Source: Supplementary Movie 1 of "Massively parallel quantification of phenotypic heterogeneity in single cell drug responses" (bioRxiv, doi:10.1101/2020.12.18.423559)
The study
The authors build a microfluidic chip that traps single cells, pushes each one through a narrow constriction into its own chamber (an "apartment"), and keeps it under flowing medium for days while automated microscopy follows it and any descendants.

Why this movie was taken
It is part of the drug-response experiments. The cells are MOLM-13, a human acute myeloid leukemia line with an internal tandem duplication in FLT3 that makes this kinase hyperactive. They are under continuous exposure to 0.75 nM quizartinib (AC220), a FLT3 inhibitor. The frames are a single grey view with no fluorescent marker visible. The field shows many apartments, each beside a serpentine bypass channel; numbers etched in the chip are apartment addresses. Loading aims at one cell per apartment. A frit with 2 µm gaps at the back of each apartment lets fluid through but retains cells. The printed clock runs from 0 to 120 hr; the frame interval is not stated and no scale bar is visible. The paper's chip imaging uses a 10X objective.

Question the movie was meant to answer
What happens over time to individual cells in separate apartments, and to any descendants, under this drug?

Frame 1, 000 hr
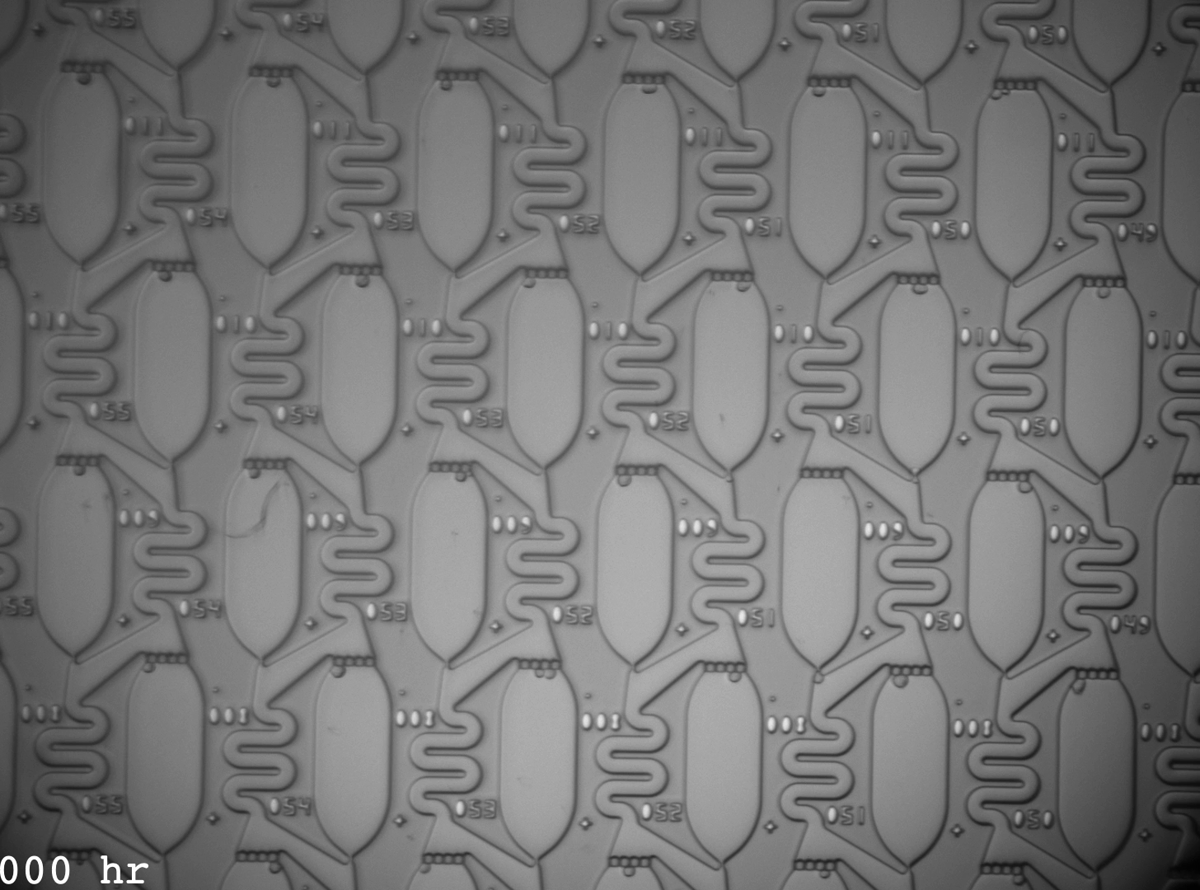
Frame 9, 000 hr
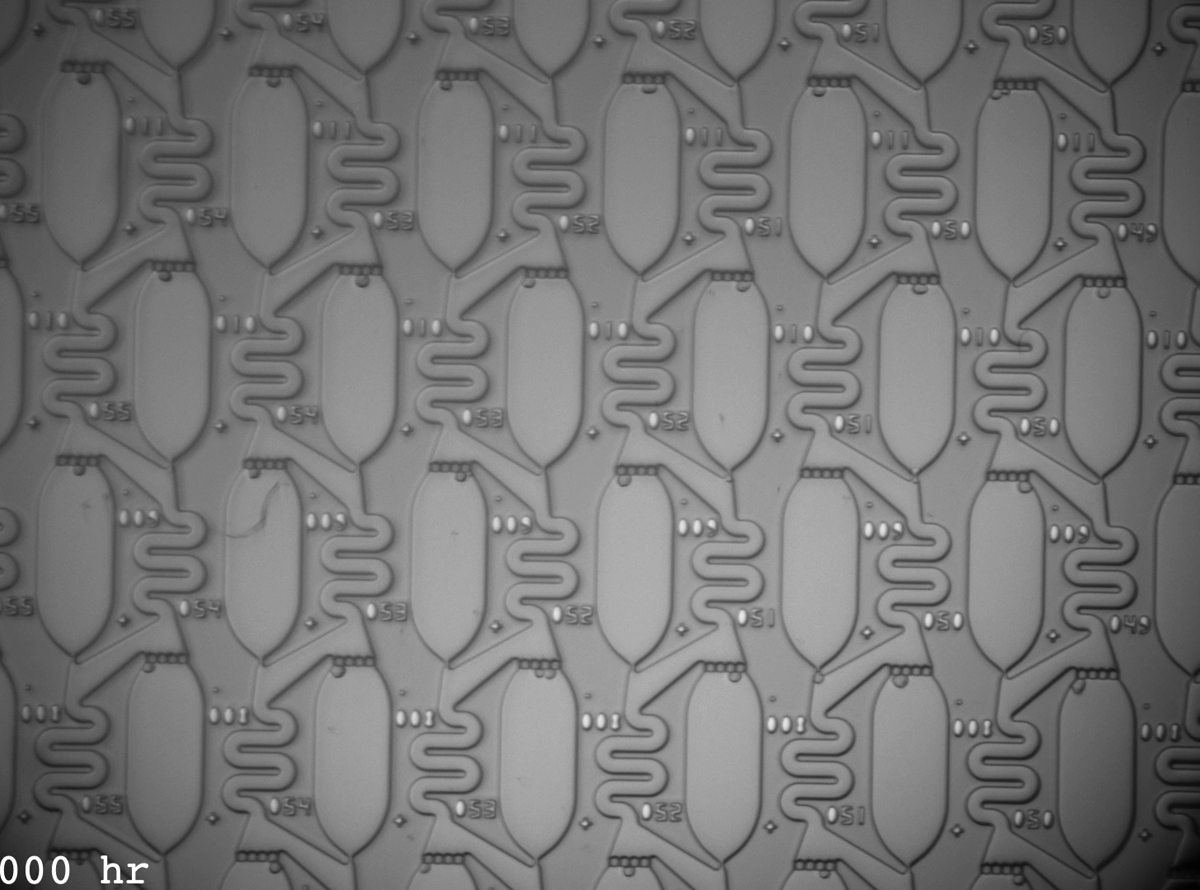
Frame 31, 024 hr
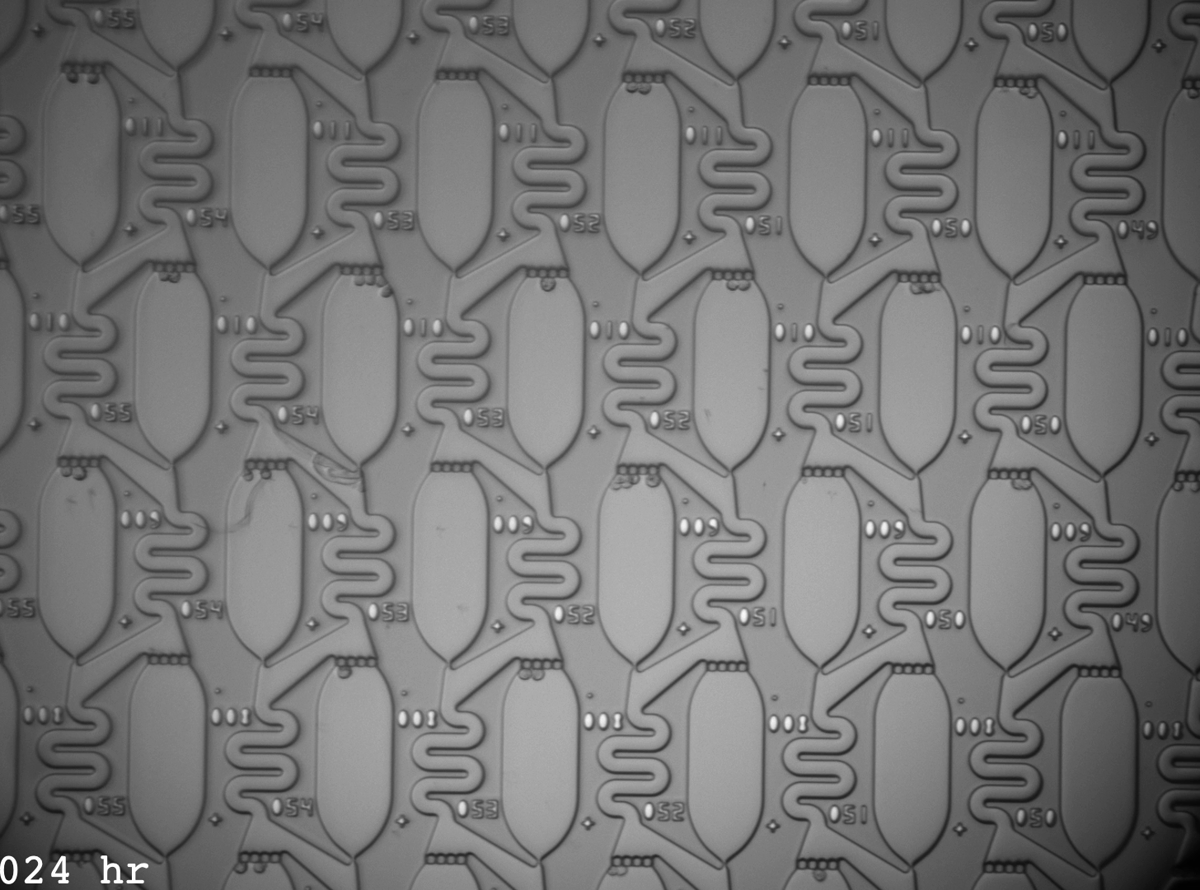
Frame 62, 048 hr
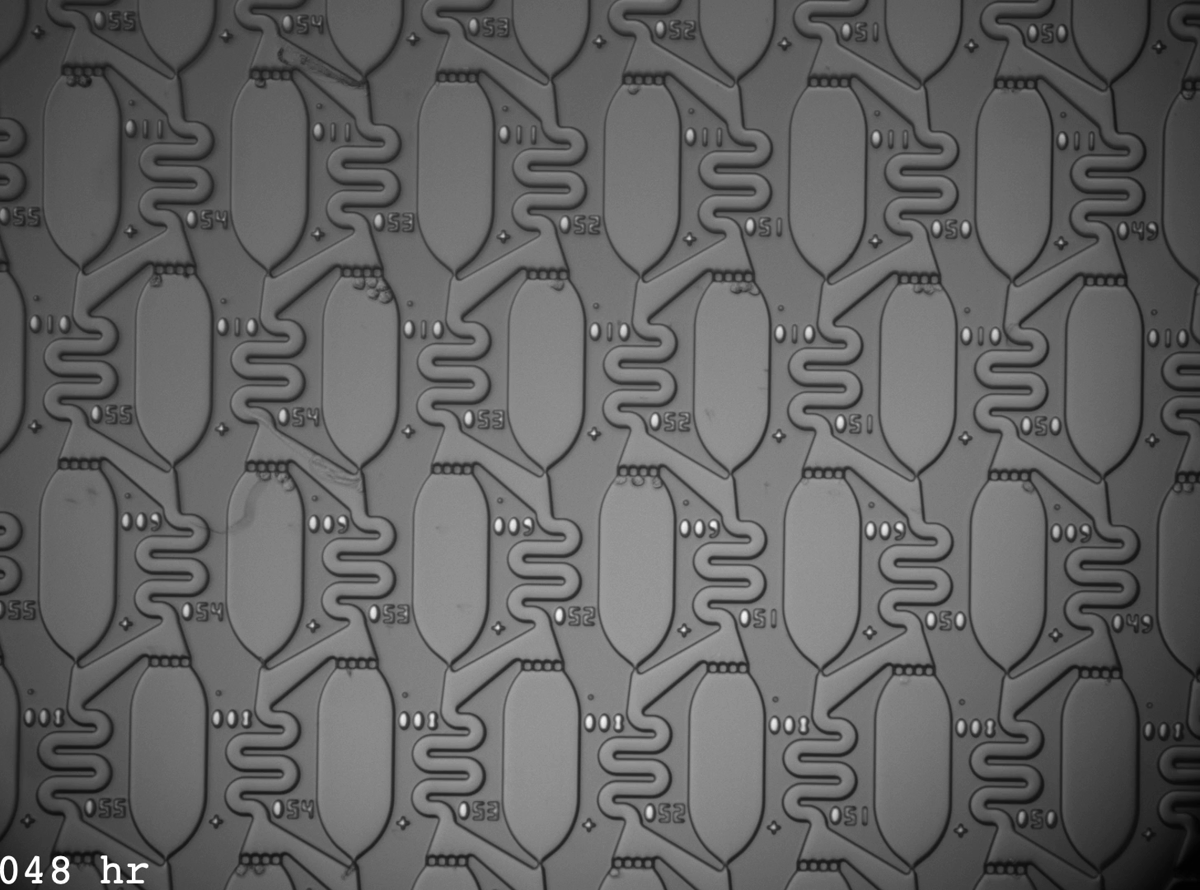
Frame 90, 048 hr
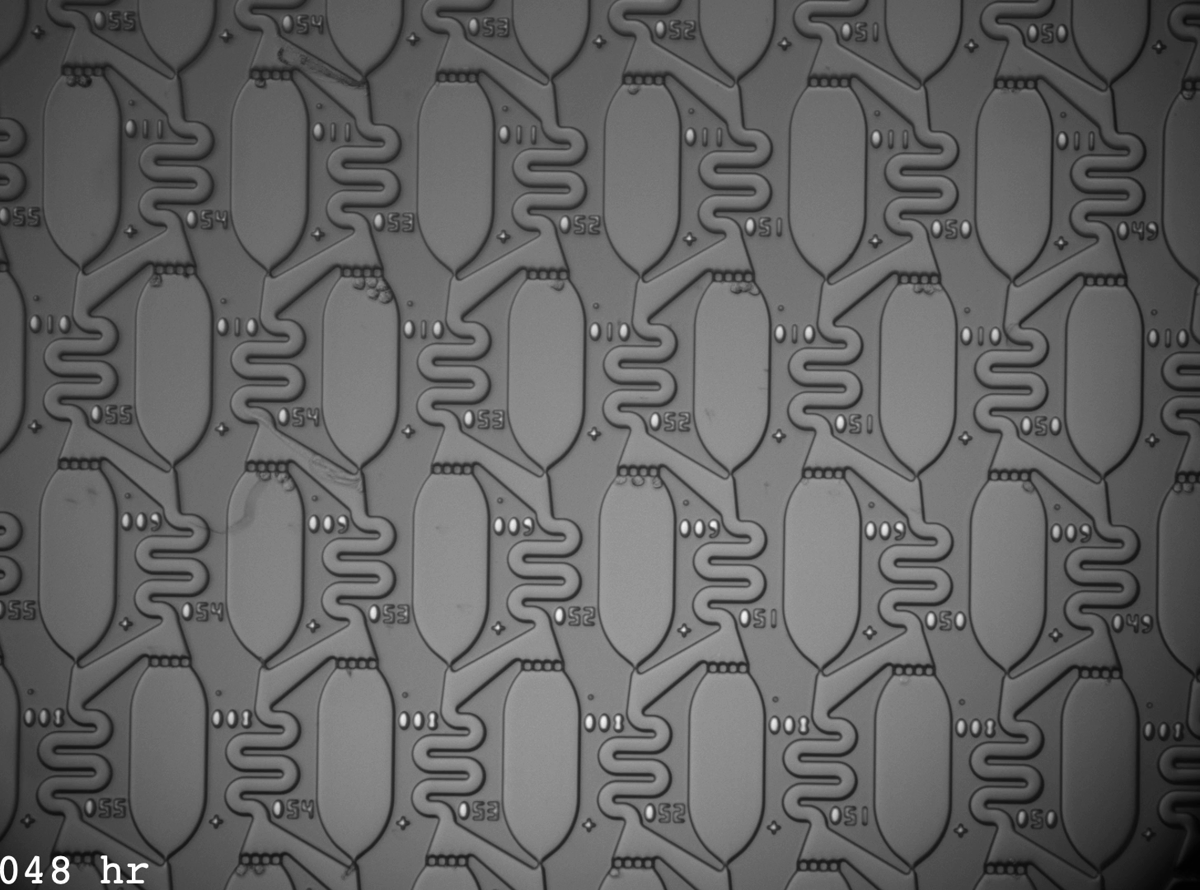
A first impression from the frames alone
The counts largely fit one founder growing at a constant rate from time zero, leaving the 24 hr count as the outlier. My notes read 4 to 5 cells between 24 and 48 hr as a lag or adaptation. Taking the whole series (one visible cell at 0 hr, about 4, 5, 9, 20 and just under 40), a single founder doubling every roughly 23 hr predicts about 2, 4, 9, 19 and 39. Every point fits reasonably except 24 hr, which is high by about two bodies. So the apparent slowdown may not be drug adaptation: two extra bodies (captured cells, debris beside the debris film, or siblings that later died) may have inflated the 24 hr count. If so, this lineage never visibly responded to 0.75 nM quizartinib, which favours tolerance already present at loading. The counts are seen; the fit and its meaning are inference, and small early numbers make it fragile.

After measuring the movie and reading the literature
Six daily images cannot explain the clone's stall
One leukemia clone of the 23 occupied chambers counted grew under quizartinib from 1 to 4, 5, 9, about 19 and about 37 cells at near-untreated overall rate, but with one image a day it cannot be decided whether the day-one count was inflated or the family briefly stalled.

MOLM-13 cells depend on hyperactive FLT3, so most should die in quizartinib. Here they largely do: of 22 chambers with one apparent founder, 9 are empty by 24 hr. One chamber fills. Did that family ever notice the drug?

What cannot be done comes first. The movie holds six real images, one per day, so no division can be followed, and there is no untreated chamber on this chip. A model comparison that I ran did not decide between explanations: constant growth, transient extra bodies, a pause and a one-time loss all reproduce the counts within a factor of two (0.048-0.093% of simulated clones).

The observation holds. My recount is 1, 4, 5, 9, about 19 and about 37. A constant 1.06 doublings per day fits all points but 24 hr, which is 0.94 log2 units high. That rate is near the untreated median of 0.95, so long-run growth looks normal.

Is the 24 hr count inflated? Against: four separable, cell-like bodies are there, and cells sit near the same places at 48 hr. Both untreated clones shown in Fig. 3b carry 4 or 5 marks at 24 hr, and the average-sized one then reaches 9, where ours reaches 5. By that comparison the odd step is 24 to 48 hr, when 8 of 13 other occupied chambers also lost bodies. For: those examples are selected fast growers; on this chip only 2 of 22 single-founder chambers held four or more at 24 hr; Fig. S3 shows day-one counts too high for division alone; and bodies do enter or re-enter chambers, as in 011 column 2 and 008 column 1. If two extras are simply granted, the fit improves about ten-fold, but two arrivals in one chamber, both gone a day later, should be uncommon.

I lean to a real early count followed by loss or delay of some daughters (about 45%), over two transient bodies (about 27%), chance timing (15%), and a second founder (10%). Seen: the counts and positions. Untested: lineage, viability, clonality and any drug cause. Tolerance at loading is compatible with either leading reading and proven by neither.

The paper reports the clone as resistant and some fast growers at 0.5 nM as practically unaffected, without counts for this clone. The published version (PMC8448449) notes its exponential fit ignores hysteresis, and lineage tracing independently supports pre-existing tolerance in this line (PMC7618455). What remains new is a caution about fitting through one cell.

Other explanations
1. First reader: about two extra bodies at 24 hr, steady growth throughout (about 27%). For: the fit; the 0.92% match if two extras are granted; bodies enter or re-enter chambers. 011 column 2 held a cell at 0 hr, none at 24 hr, a body at 48 hr; 008 column 1 was empty at 24 and 48 hr, held a body at 72 hr, empty at 96 hr. Against: of 9 chambers empty at 24 hr, 48 hr shows 1 clear body and 1 pale ghost, so two arrivals in one chamber are uncommon, and both must be gone by 48 hr; no remnant is seen.
2. Chance in division timing with a constant rate (about 15%). Lowest match, 0.048%, but only two-fold below my reading; 4 or more at 24 hr arises in 9.8% of these simulations, close to 2 of 22 seen.
3. A captured second founder that joined the colony (about 10%). Same evidence of entry; daily images cannot exclude it.
4. Miscount through overlap or defocus (about 3%). Images at 0 and 24 hr are softer, but bodies are separable.

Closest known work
PMC8448449 (opened at passages) is nearest: published version, same clone, same claim about fast growers, and a statement that the exponential fit 'ignored any hysteretic effects'. It gives, in the passages read, no daily counts for this clone. Left as new: only the recount and the demonstration that it cannot separate the explanations.
PMC7618455 (opened at passages): lineage tracing in MOLM-13; 344 pre-resistant and 3848 pre-sensitive lineages for quizartinib. Same line, drug and idea of pre-existing tolerance; differs in barcodes and transcriptomes rather than growth curves.
PMC12469175 (found, not opened): time-lapse of drug-persister kinetics in other cancer lines.

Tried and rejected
Automatic segmentation at the frit merged cells with walls, discarded. Circle fits for cell size were plausible for most 0 hr founders (colony founder 14 px; 5 of 22 larger) but visibly wrong in crowds, so no biomass claim. First field crops were misplaced, redone in a check. My first simulation, with uncorrelated cycles, made constant growth look very unlikely (4 then 4-5 in at most 0.4% without death); the fuller comparison with correlated cycles and wider priors does not support so strong a contrast, and I lowered my confidence from 60% to 45%.

